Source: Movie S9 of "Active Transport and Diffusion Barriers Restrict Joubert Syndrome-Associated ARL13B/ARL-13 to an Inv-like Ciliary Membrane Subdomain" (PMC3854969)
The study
The authors use C. elegans sensory neurons and mammalian cells to ask how the ciliary membrane-associated small GTPase ARL-13 is transported to, and kept in, its part of the cilium, and what intraflagellar transport (IFT) and transition zone genes do in this.

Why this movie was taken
It is part of a fluorescence recovery after photobleaching (FRAP) series in living, immobilised early adult worms. ARL-13::GFP (greyscale) is filmed in phasmid (tail) cilia by spinning disk microscopy. Seven panels, left to right: dyf-13 (IFT-B), nphp-4 (NPHP module), dyf-13;nphp-4 double mutant, mks-5 (MKS module), mks-2;nphp-4 double mutant, xbx-1 (IFT-dynein) and dyf-6 (IFT-B). There is no wild-type panel. Brackets mark the periciliary membrane signal at the ciliary base, which is bleached with one 488 nm laser pulse; the ciliary signal is not targeted. The clock runs from 'prebleach' to 1200 s; the 12 frames are unevenly spaced (stated times: immediately post-bleach, 15, 30, 60, 120, 180, 240, 300, 600, 900 and 1200 s). Scale bar 2 µm.

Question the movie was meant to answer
After the periciliary pool is bleached, does its signal change over time, how fast and how far, what happens to the ciliary signal, and does this differ between genotypes?

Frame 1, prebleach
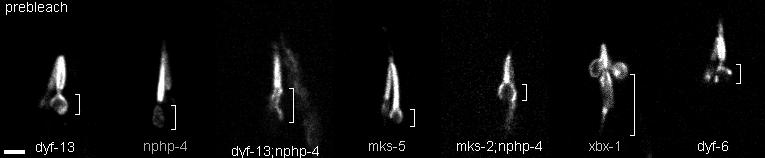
Phasmid neurons end their dendrites in a cilium, and ARL-13, a lipid-anchored small GTPase, normally concentrates in the membrane of its proximal part, the middle segment. Known work places two systems around that compartment: the transition zone, where MKS and NPHP proteins link axoneme to membrane and limit exchange, and IFT, whose IFT-B particles and dynein carry cargo and build the axoneme. In healthy worms ARL-13 is excluded from the transition zone, and this exclusion breaks down in mks-5 mutants and transition zone double mutants (PMC4794247).

Before the bleach, all seven mutants hold ARL-13::GFP in a bright cilium and a basal pool. In dyf-13, nphp-4 and mks-5 two cilia lie side by side, presumably those of PHA and PHB. The basal pool outlines a ring in dyf-13, mks-5 and mks-2;nphp-4, as expected of membrane around a swollen ciliary base; in nphp-4 it is a faint oval. ARL-13 also extends about 3 µm down what is probably the dendrite in mks-2;nphp-4. The xbx-1 neuron is most disturbed, with rounded, rimmed swellings flanking the cilium and signal along the distal dendrite. The dyf-6 base is patchy.

Bleaching the basal pool asks whether it is resupplied, and from where. If ciliary ARL-13 crosses the transition zone, the base should regain signal while the cilium loses it; dendritic delivery could refill the base without that loss.

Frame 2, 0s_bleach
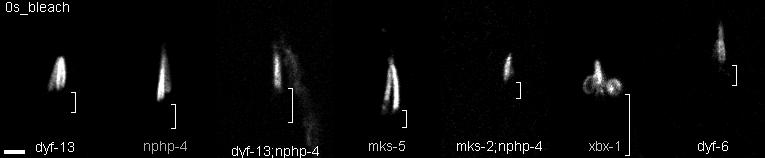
The laser pulse has destroyed GFP fluorescence in the bracketed basal pool of all seven genotypes, to a few percent of its earlier level in most. ARL-13 itself should still sit in that membrane, unseen, so any returning signal must come from unbleached or newly delivered protein. The rings of dyf-13, mks-5 and mks-2;nphp-4, the nphp-4 oval and the dyf-6 patches are gone. In mks-2;nphp-4 the pulse also removed the dendritic signal below the bracket, so the nearest bright membrane left is the cilium. The neighbouring, unbracketed base in mks-5 keeps over half its signal.

In xbx-1 the proximal signal is cut off sharply near the top of the bracket, but the rimmed swellings and a little signal between them survive. These form a second reservoir beside the cilium, and later refilling there need not come from the cilium alone.

The cilia were not targeted but some dimmed at once: dyf-6 by about half, mks-2;nphp-4 by a third and dyf-13;nphp-4 by over a quarter, against about 15% or less elsewhere. Stray bleaching or a focus shift is likely; very fast exchange during the pulse cannot be shown from one frame. Because the brightest cilia were clipped before the pulse, this state is the fairer baseline for later ciliary loss.

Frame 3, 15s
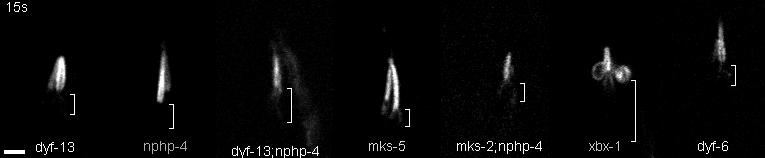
Unbleached ARL-13::GFP is already spreading back into the bleached membrane. In xbx-1 two faint streaks run down from between the swellings, brightest at the top and fading within about 1.5 µm. That gradient fits lateral diffusion of a lipid-anchored protein from the unbleached edge; delivery up the dendrite should instead bring signal from the far end, which is still dark. The streaks are probably the two sides of one dendrite, or two neighbouring ones. Since the swellings and the signal between them lie closest, this return need not have crossed the transition zone.

The dyf-13;nphp-4 base has regained about a fifth of its earlier signal, strongest next to the cilium, and thin arms now leave the lower end of the mks-5 cilium. In mks-2;nphp-4 a faint arm extends from the cilium and a patch lies on the other side of the base. In dyf-13 a very faint trace begins just below the ciliary neck. The dyf-6 base has only weak specks, and the nphp-4 base is dark.

Most cilia are a few percent dimmer, too little to assign a cause. The mks-2;nphp-4 cilium has not regained the brightness it lost with the pulse, so stray bleaching is likelier there than a brief focus shift; dyf-6 has brightened slightly.

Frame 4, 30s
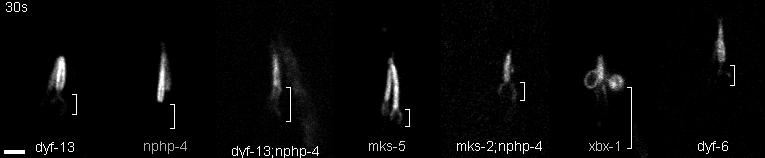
ARL-13::GFP has now re-entered the periciliary membrane in four genotypes, within half a minute. The dyf-13;nphp-4 base is back to nearly a third of its earlier signal, mks-5 somewhat above that and mks-2;nphp-4 about a fifth. The mks-5 arms curve into a thin loop, the two sides of the mks-2;nphp-4 base are outlined below its cilium, and in dyf-13 a faint rim already runs down one side of the swollen base. These outlines follow the prebleach rings, so protein is spreading through one continuous basal membrane, with the cilium the nearest bright source. The dyf-13;nphp-4 and mks-5 cilia are now 13-17% below their post-bleach level, compatible with export, though focus or imaging bleach could do the same.

The nphp-4 base stays dark. Its MKS module is intact and may slow exit, but a pool that was faint to begin with would be the last to become visible. The dyf-6 base shows only weak specks.

The xbx-1 streaks remain graded from the swellings and hardly longer, with one speck further down where the dendrite was brightest before the bleach. Its cilium is dimmer, but the swellings also changed appearance, so a focus shift could explain this rather than export.

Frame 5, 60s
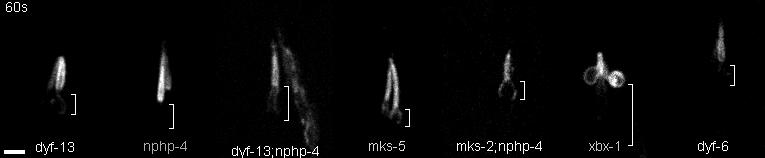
ARL-13::GFP has spread further around the dyf-13 base, where the rim is brighter and can be followed down one side to the dendritic face about 2 µm from the cilium. Protein therefore crosses the swollen base within a minute once it is released. In mks-2;nphp-4 the base stands out as a sharper arch joined to the cilium, without more total signal, and the mks-5 loop persists at its 30 s level. The paired lines below the dyf-13;nphp-4 cilium are slightly weaker. Early return in these three has largely levelled off, while dyf-13 is still filling. The nphp-4 base remains dark.

Several cilia have dimmed over the same half minute, by about 15% in dyf-13, 12% in mks-2;nphp-4 and a quarter in mks-5. Export would cause this, but so would imaging bleach or focus. The dyf-6 cilium dims as much without any basal gain, so dimming alone is not evidence of export.

The xbx-1 cilium and one swelling have brightened again, so the earlier dimming was probably focus. Its dendritic streaks are weaker, meaning their apparent advance at 30 s was also partly focal. The long band beside the dyf-13;nphp-4 cilium is probably neighbouring tissue coming into focus, not recovery.

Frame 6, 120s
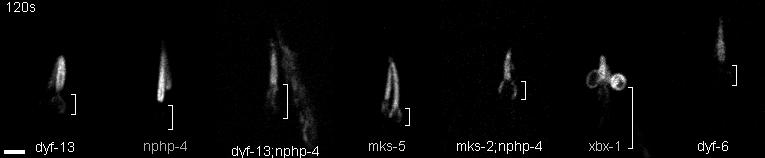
ARL-13::GFP continues to fill the dyf-13 base, where both arms of the rim are brighter. The other responding bases make only small gains: mks-2;nphp-4 and dyf-13;nphp-4 return to about their best level so far, and the mks-5 loop is steady. Total signal therefore rises slowly although the outline was reached early, so spreading round the base is not what limits recovery. Supply is probably limiting, either by passage through the transition zone or by slow movement of ARL-13 within the cilium; when half of a wild-type cilium is bleached, redistribution takes minutes (Movie S12).

The cilia keep dimming as this happens, by about 15% over the minute in dyf-13 and 17% in dyf-13;nphp-4, which suits slow export plus imaging bleach.

In xbx-1 the dendritic streaks are slightly stronger, still brightest near the swellings, within the earlier focal fluctuation. The two swellings now differ: the brighter one remains full, while the thinner-rimmed one has faded by about a tenth. That could be drainage or a tilt of the worm.

The nphp-4 and dyf-6 bases remain essentially dark. The dyf-6 cilium has dimmed further with no basal return, so loss from a cilium does not by itself mean refilling of the base.

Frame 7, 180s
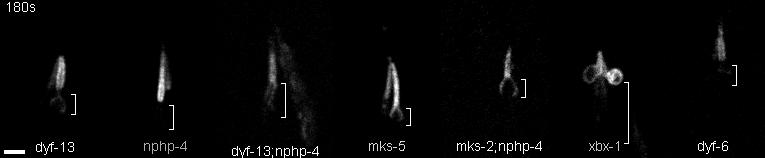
ARL-13::GFP in the basal membrane has changed little over this minute. In mks-2;nphp-4 it outlines both sides of the swollen base as an arch, open toward the dendrite, and the mks-5 loop joins the cilium by two clear arms. The dyf-13 rim gains slightly, most on the side far from the cilium. Outlines that stay continuous with the cilium fit protein leaving through a weakened transition zone and spreading within the membrane.

The dyf-13;nphp-4 cilium is dimmer while its basal lines persist. Export could do this, but the neighbouring tissue dims too, so focus or imaging bleach also contributes. The mks-5 cilium of the bracketed base brightens again, showing that part of its earlier dimming was focal. The dyf-13 cilium has dimmed steadily, to about 60% of its post-bleach level.

In xbx-1 the dendritic streaks are brighter about 1 µm below the swellings, with faint traces further down, so protein is still creeping outward. The gain is small, however, beside a reservoir whose brighter swelling is undiminished.

A faint patch appears at the dyf-6 base, but its cilium also looks brighter, so this may be focal. The nphp-4 base shows only the first faint specks, nearest the cilium.

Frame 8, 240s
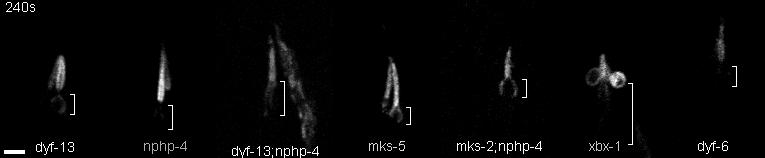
ARL-13::GFP has begun to return to the nphp-4 base, as a faint arc over the half nearest the cilium, about a tenth of the original pool. Because it appears first beside the cilium, entry from that side is more likely than dendritic delivery. This base lags the other transition zone mutants by minutes, as expected if the intact MKS module slows exit, although the low starting level also delays detection.

In dyf-13 the rim is slightly brighter, mainly on its far side, but remains an open arch with one long and one short arm. The mks-5 loop and mks-2;nphp-4 arch persist with little gain. Basal lines in dyf-13;nphp-4 are no brighter. These bases seem near balance with a supply that is itself shrinking: the mks-5 and dyf-13 cilia now hold about 60% of their post-bleach signal, through export, imaging bleach or both.

In xbx-1 the dendritic streaks are no stronger and still fade away from the swellings. The brighter swelling remains full, but the thinner-rimmed one has lost about a third of its post-bleach signal. The nearest micrometre of dendrite holds only about an eighth of its original ARL-13, so most of that pool is exchanging slowly.

The faint dyf-6 basal patch has gone as its cilium dimmed, supporting a focal cause rather than recovery.

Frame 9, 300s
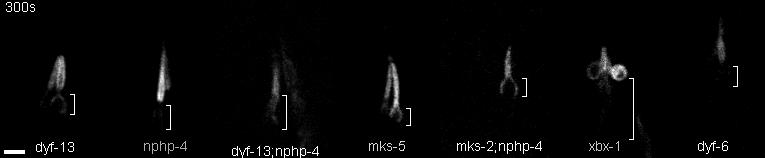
ARL-13::GFP remains in exchange with the basal membrane, and the strongest signal is still next to the cilium. In mks-2;nphp-4 the arch is crisp, with arms running straight out of the ciliary base, and the mks-5 loop reaches its fullest, at about two fifths of the original pool. Both cilia have meanwhile fallen to roughly 60% of their post-bleach level. Arms rooted in a dimming cilium fit exit through a weakened transition zone better than supply from the dendrite, although imaging bleach must account for part of the loss.

The nphp-4 arc is clearer and has reached about 14% of the original pool beneath a cilium that is slowly dimming, so this base is refilling too. The dyf-13 rim is unchanged in extent, an arch open on one side.

In dyf-13;nphp-4 the basal signal holds while the cilium and neighbouring tissue dim sharply together; a focus change explains this better than sudden export.

The xbx-1 streaks are no longer or brighter. One swelling is still near its prebleach level while the cilium beside it has lost two fifths since the pulse, so imaging bleach alone is unlikely to explain the ciliary loss; the other swelling has also faded, and a tilt could contribute. The dyf-6 base stays dark.

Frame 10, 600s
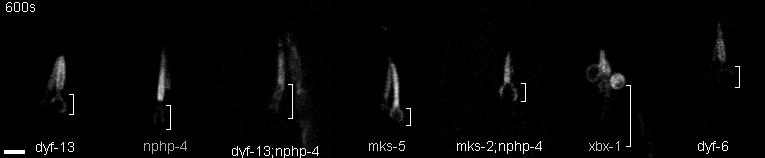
ARL-13::GFP now outlines the whole nphp-4 base as a faint oval, a quarter of the original pool, while the cilium above it has dimmed by about a quarter over the same five minutes. This is the clearest basal gain of the interval and suits slow export from the cilium, though imaging bleach or focus could dim it too. This pool refills over ten minutes where dyf-13;nphp-4, mks-5 and mks-2;nphp-4 did most of their refilling in under one.

Elsewhere exchange has levelled off. The dyf-13 rim gains a little on its far side. The mks-5 loop is more even but dimmer in total, as expected when its own cilium is also fading. The mks-2;nphp-4 base is still an arch open toward the dendrite, slightly beaded, and dyf-13;nphp-4 keeps weak basal signal without gain.

In xbx-1 the reservoir is no longer full: the brighter swelling has lost over a quarter of its signal since 300 s and lies about half a micrometre further toward the dendrite, and the thinner-rimmed one has faded further. Some of this may be focus, since the swelling's shape has changed. The dendritic signal has not advanced and is weaker about 1 µm down, so what leaves the swellings is not accumulating in the dendrite. The dyf-6 base remains near dark.

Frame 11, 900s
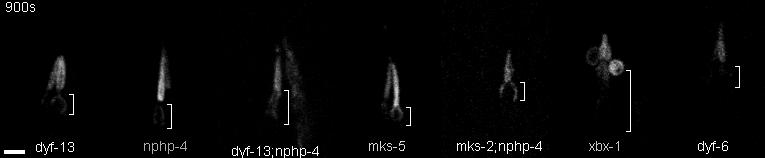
ARL-13::GFP keeps rising only in the nphp-4 base, where the oval is clearer and now holds about a third of the original pool. Slow exit past a gate with its MKS module intact would give this late, steady refilling; the cilium, much dimmer than after the pulse, holds ample protein to supply it. Dendritic supply is less likely, because when base and cilium are bleached together almost nothing returns to an nphp-4 base in twenty minutes (Movie S11).

The other bases are at a plateau or slipping. The mks-5 loop is fainter, the dyf-13 arch slightly so, and the mks-2;nphp-4 arch and dyf-13;nphp-4 legs hold. Their cilia have continued to dim, to roughly half of the post-bleach level in dyf-13, mks-5 and dyf-13;nphp-4. Base and cilium therefore probably approach balance with each other while imaging bleach lowers both.

In xbx-1 the thinner-rimmed swelling has faded again while the brighter one holds at its reduced level. Signal between the swellings is diffuse, and the dendrite beyond holds only faint specks, so protein near the reservoir still barely reaches it. The dyf-6 base stays near dark.

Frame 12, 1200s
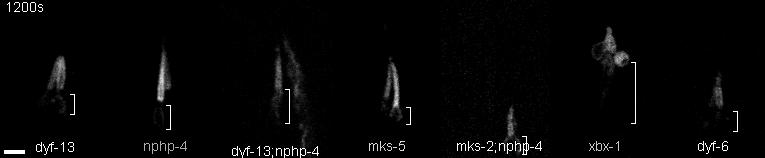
ARL-13::GFP shows no further gain in any basal membrane that can be judged, so after twenty minutes recovery is incomplete. The dyf-13 and mks-5 rims are broken and fainter, the dyf-13;nphp-4 legs have blurred into haze, and the nphp-4 oval is weaker; focus and imaging bleach can explain these losses. The mks-2;nphp-4 worm has moved, but the upper arms of its base still leave the cilium. The dyf-6 worm moved too, and only faint patches lie beneath its cilium.

In xbx-1 two short streaks persist below the swellings with faint traces beyond. Both swellings are depleted, the brighter to about 70% and the thinner-rimmed one to about 30% of post-bleach signal, yet the dendrite has gained almost nothing. Their ARL-13 may sit in membrane poorly joined to it, with imaging bleach or tilt lowering the signal.

Overall, every cilium has dimmed, to between about 45% and 70% of its post-bleach level, while outlines rooted in the cilium appeared at its base. With base and cilium bleached together, almost nothing returns in dyf-13 and nphp-4 and about a tenth in mks-5 (Movie S11), so the cilium is the likelier main source here. How much of its loss is export, rather than imaging bleach, cannot be settled without an unbleached control, and genotype rates cannot be ranked securely from one worm each.

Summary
ARL-13 is a lipid-anchored GTPase normally concentrated in the middle-segment membrane of the cilium, with the transition zone and IFT helping to keep it there. All seven mutants began with ARL-13::GFP in both the cilium and the basal membrane. The pulse removed nearly all basal fluorescence while the cilia stayed lit.

Signal returned fastest in dyf-13;nphp-4, mks-5 and mks-2;nphp-4, which regained about 20-40% of the original pool by 30 s and then levelled off. The dyf-13 rim crossed the base by 60 s but filled over minutes, to just under 20%. The nphp-4 base was dark for two minutes, showed an arc from 240 s and reached about a third at 900 s. In xbx-1 the nearest micrometre of dendrite regained about 15%; dyf-6 regained almost nothing.

Protein probably leaves the cilium and spreads along continuous basal membrane. All cilia dimmed meanwhile, to about 45-70% of their post-bleach level by 1200 s.

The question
The movie answers in large part. Basal signal returns within 15-30 s in three genotypes, over minutes in dyf-13 and late in nphp-4, always incompletely; it stays near the swellings in xbx-1 and is doubtful in dyf-6. The ciliary signal falls in every genotype (compare 0, 300 and 1200 s).

The cilium is the likelier main source, because outlines start at its lower end and because bleaching base and cilium together leaves almost no return in dyf-13 or nphp-4 and about a tenth in mks-5 (Movie S11). Imaging bleach contributes to the ciliary loss, but one xbx-1 swelling kept its prebleach level to 300 s while the cilium beside it lost two fifths. Focus changes, clipped prebleach signal, one worm per genotype and no wild type prevent exact rates or a firm ranking.

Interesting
1. The dyf-13;nphp-4 base refills within 30 s, dyf-13 over minutes and nphp-4 over about 15 minutes. IFT-B and the NPHP module may restrain ARL-13 exit in parallel, and the intact MKS module may hold the gate in nphp-4. Low to moderate confidence, since the nphp-4 pool is faint and each genotype is one worm. Repeat with many worms and wild type, normalising the base to its own cilium.

2. Recovery is incomplete, yet in dyf-13;nphp-4 and mks-5 the base-to-cilium ratio climbs back to roughly 70% of its prebleach value. Much of the deficit may reflect a shrinking unbleached pool rather than immobile protein. Moderate confidence. Use low-dose imaging with unbleached worms alongside, and bleach half of one base to measure local mobility.

3. The xbx-1 swellings, one about 1.7 µm wide, fade unequally while the adjoining dendrite barely refills. They may be membrane poorly joined to the dendrite, perhaps forming ectosomes; other worm neurons bud ectosomes about 1 µm wide from the ciliary base when ciliary traffic is disturbed (PMC8492061). Moderate confidence in the observation, low in the cause. Bleach one swelling and follow its neighbours, and check continuity by electron microscopy with a glial marker.

